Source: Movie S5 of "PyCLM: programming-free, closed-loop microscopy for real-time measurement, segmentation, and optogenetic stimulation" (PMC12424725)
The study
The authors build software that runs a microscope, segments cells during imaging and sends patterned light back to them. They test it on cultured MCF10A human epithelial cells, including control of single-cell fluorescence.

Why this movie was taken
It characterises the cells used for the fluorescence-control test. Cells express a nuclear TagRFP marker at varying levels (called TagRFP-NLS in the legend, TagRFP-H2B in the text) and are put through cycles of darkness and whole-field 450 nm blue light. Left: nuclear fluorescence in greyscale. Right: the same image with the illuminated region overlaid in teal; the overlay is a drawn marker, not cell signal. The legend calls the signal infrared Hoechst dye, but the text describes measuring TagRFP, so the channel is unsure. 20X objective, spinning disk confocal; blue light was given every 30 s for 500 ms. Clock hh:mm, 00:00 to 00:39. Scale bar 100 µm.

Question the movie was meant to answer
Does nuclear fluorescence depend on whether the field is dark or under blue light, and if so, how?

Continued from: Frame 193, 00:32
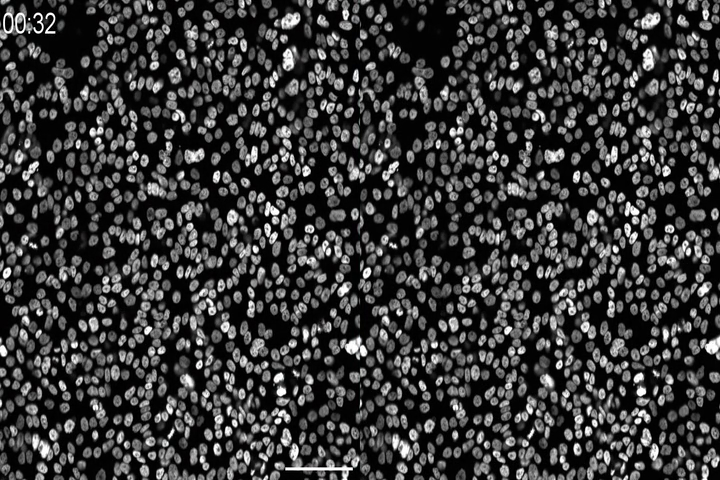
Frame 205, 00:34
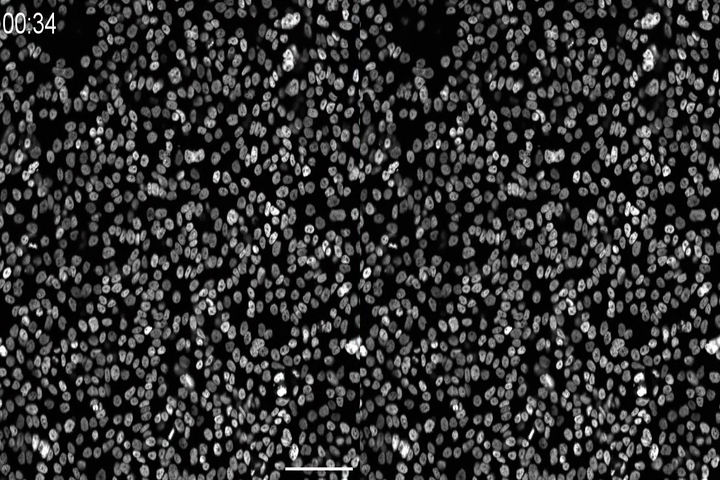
The nuclear label keeps losing fluorescence in the dark, now about four minutes into the second dark period. Between 00:32 and 00:34 bright and dim nuclei fade together in small, steady steps with no floor yet, keeping their rank, positions and nucleolar dark spots. The first dark period was at a similar stage at 00:14, also falling gradually, so the loss appears to repeat with broadly similar kinetics, though only measured intensities could compare the rates.

If this is TagRFP, a similar decay after one full cycle suggests that most chromophores still switch and that cycling has not greatly changed how they return to the dim state. Some of the compact bright nuclei and clusters that seemed steady at 00:32 now dim slightly and show internal texture, which supports display clipping, rather than resistance to switching, as the reason they lagged. For control, this slow fall probably limits how fast withholding light can lower a cell's signal.

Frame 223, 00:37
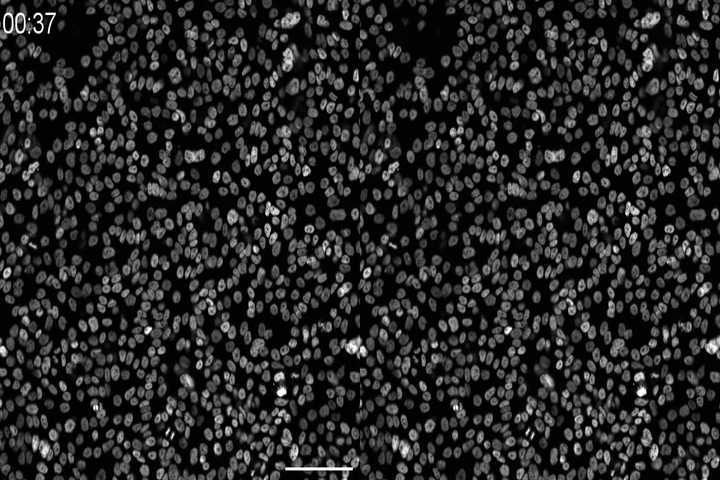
The nuclear label keeps fading about seven minutes into the second dark period, while a further cell goes through anaphase. Between 00:34 and 00:37 bright and dim interphase nuclei lose signal together in small steps, with no clear floor, much as at 00:17 in the first dark period. If this is TagRFP, bright chromophores are probably still returning to the dim state by thermal relaxation, imaging-driven switching-off or both.

A single bar-like metaphase plate splits around 00:35 into two short parallel bars, which stay paired at 00:37. This cell's chromatin was still condensing inside an intact-looking nucleus during the first blue period, so it has gone from prophase to anaphase across both light cycles. In other work, separase cleaves cohesin at this point and the spindle pulls sister chromatids apart. The label travels with both chromatid sets, as it did in the earlier divisions, which strengthens the case for TagRFP-H2B or a DNA dye over free TagRFP-NLS. Two rounds of blue light did not stop this cell from entering anaphase, though a handful of divisions without an unlit control cannot exclude subtler light stress.

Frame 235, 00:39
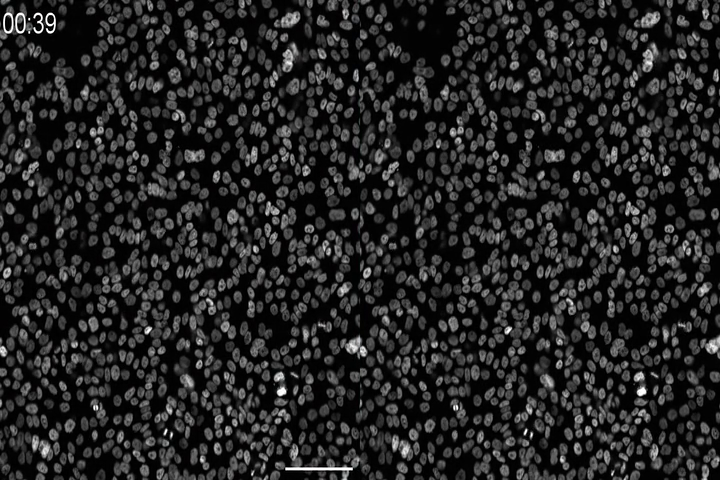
The nuclear label is still losing fluorescence nine minutes into the second dark period. Between 00:37 and 00:39 bright and dim interphase nuclei fade slightly together, with no clear floor, to about half their plateau level, as they had near 00:19. Two rises under blue light and two slow falls in darkness answer the movie's question: nuclear fluorescence depends on recent light history, brightening with a half-time of about two minutes and fading with one of about five. If this is TagRFP, reversible chromophore switching fits best, though some bleaching and the cause of the dark decay remain unresolved.

The dividing cell's two chromatid sets stay paired but become shorter and thicker, probably compacting in late anaphase. In another cell, a metaphase plate opens into two sets just before the movie ends, probably the onset of anaphase. An irregular chromatin mass beside the large bright cluster becomes more bar-like, perhaps as chromosomes align at metaphase, although a rotating spindle could look similar. Condensed chromatin keeps the label, favouring H2B or DNA dye localisation, while the switching favours TagRFP; together they suggest TagRFP-H2B, without proving it.

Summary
MCF10A cells in a crowded monolayer carry a nuclear label whose fluorescence rises under blue light and fades without it. From 00:00, almost all nuclei brightened together, about threefold as displayed and mostly within four minutes, and neared a plateau by 00:07–00:09. Pulses stopped at 00:10; nuclei did not drop at once but faded gradually to about half by 00:19. Renewed pulses from 00:20 restored most of the signal by 00:23, and the second plateau, by 00:26–00:29, matched the first within a few percent. A second dark period from 00:30 repeated the slow decline to 00:39.

Cells largely kept their brightness rank, positions and nucleolar dark spots, so light probably changes how much of each nucleus's existing label fluoresces. If this is TagRFP, its chromophores probably switch reversibly between dim and bright states, as in rsTagRFP, which blue light turns on and yellow light turns off [PMC9223536]. Blue pulses would build up the bright state; thermal relaxation, imaging light or both would drain it. Mitosis continued throughout: at least five cells began anaphase, near 00:07, 00:11, 00:18, 00:35 and 00:39.

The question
Yes: nuclear fluorescence depends on illumination, and specifically on light history over the preceding minutes. Nuclei are dim at 00:00, bright at 00:09, dimmer at 00:19, bright again at 00:29 and dimmer at 00:39. The half-time is about two minutes for rising and five for fading, nearly the same in both cycles. The first images of darkness (00:10, 00:30) are only 1–2% dimmer than those before, and the first image of renewed light (00:20) is about 8% brighter, so most of the response lags the light.

The movie answers the dependence clearly but the mechanism only partly. Two cycles make drift unlikely, and in companion Movie S6 lit nuclei brighten while unlit ones in the same field hold or fade. Recovery to nearly the same plateau shows that the fading was not mainly bleaching. It does not confirm the label's identity, exclude a few percent of bleaching, separate thermal from imaging-driven decay, or test other wavelengths.

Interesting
1. Nuclei are roughly 1.6 times as bright, as displayed, after nine minutes of darkness (00:19, 00:39) as at 00:00. The return to the dim state may be unfinished: simple exponential decays extrapolate to about the 00:00 level. Some label may instead stay bright, since TagRFP in other cells shows irreversible photoactivation under alternating excitation [PMC7160135]. I am confident of the difference, not its cause. Longer darkness with varied imaging frequency would test both.

2. Condensed chromosomes keep the label: in all five anaphases, both separating sets carry it. This favours TagRFP-H2B or a DNA dye over free TagRFP-NLS; together with switching, TagRFP-H2B is likely but unproven. Spectral imaging, with and without dye, would decide. Whether blue light delays mitosis needs division timing in unlit controls.

3. A compact cluster in the lower part of the monolayer stays about three times brighter than a typical nucleus at 00:00, 00:19 and 00:39. That constant ratio suggests its label switches much like its neighbours', so its cells probably hold more or denser label: condensed, dying or mitotic chromatin, or stacked nuclei. I am unsure which, especially because clipping hides its bright level. Unsaturated z-stacks with a caspase reporter and a phospho-histone H3 stain would help.

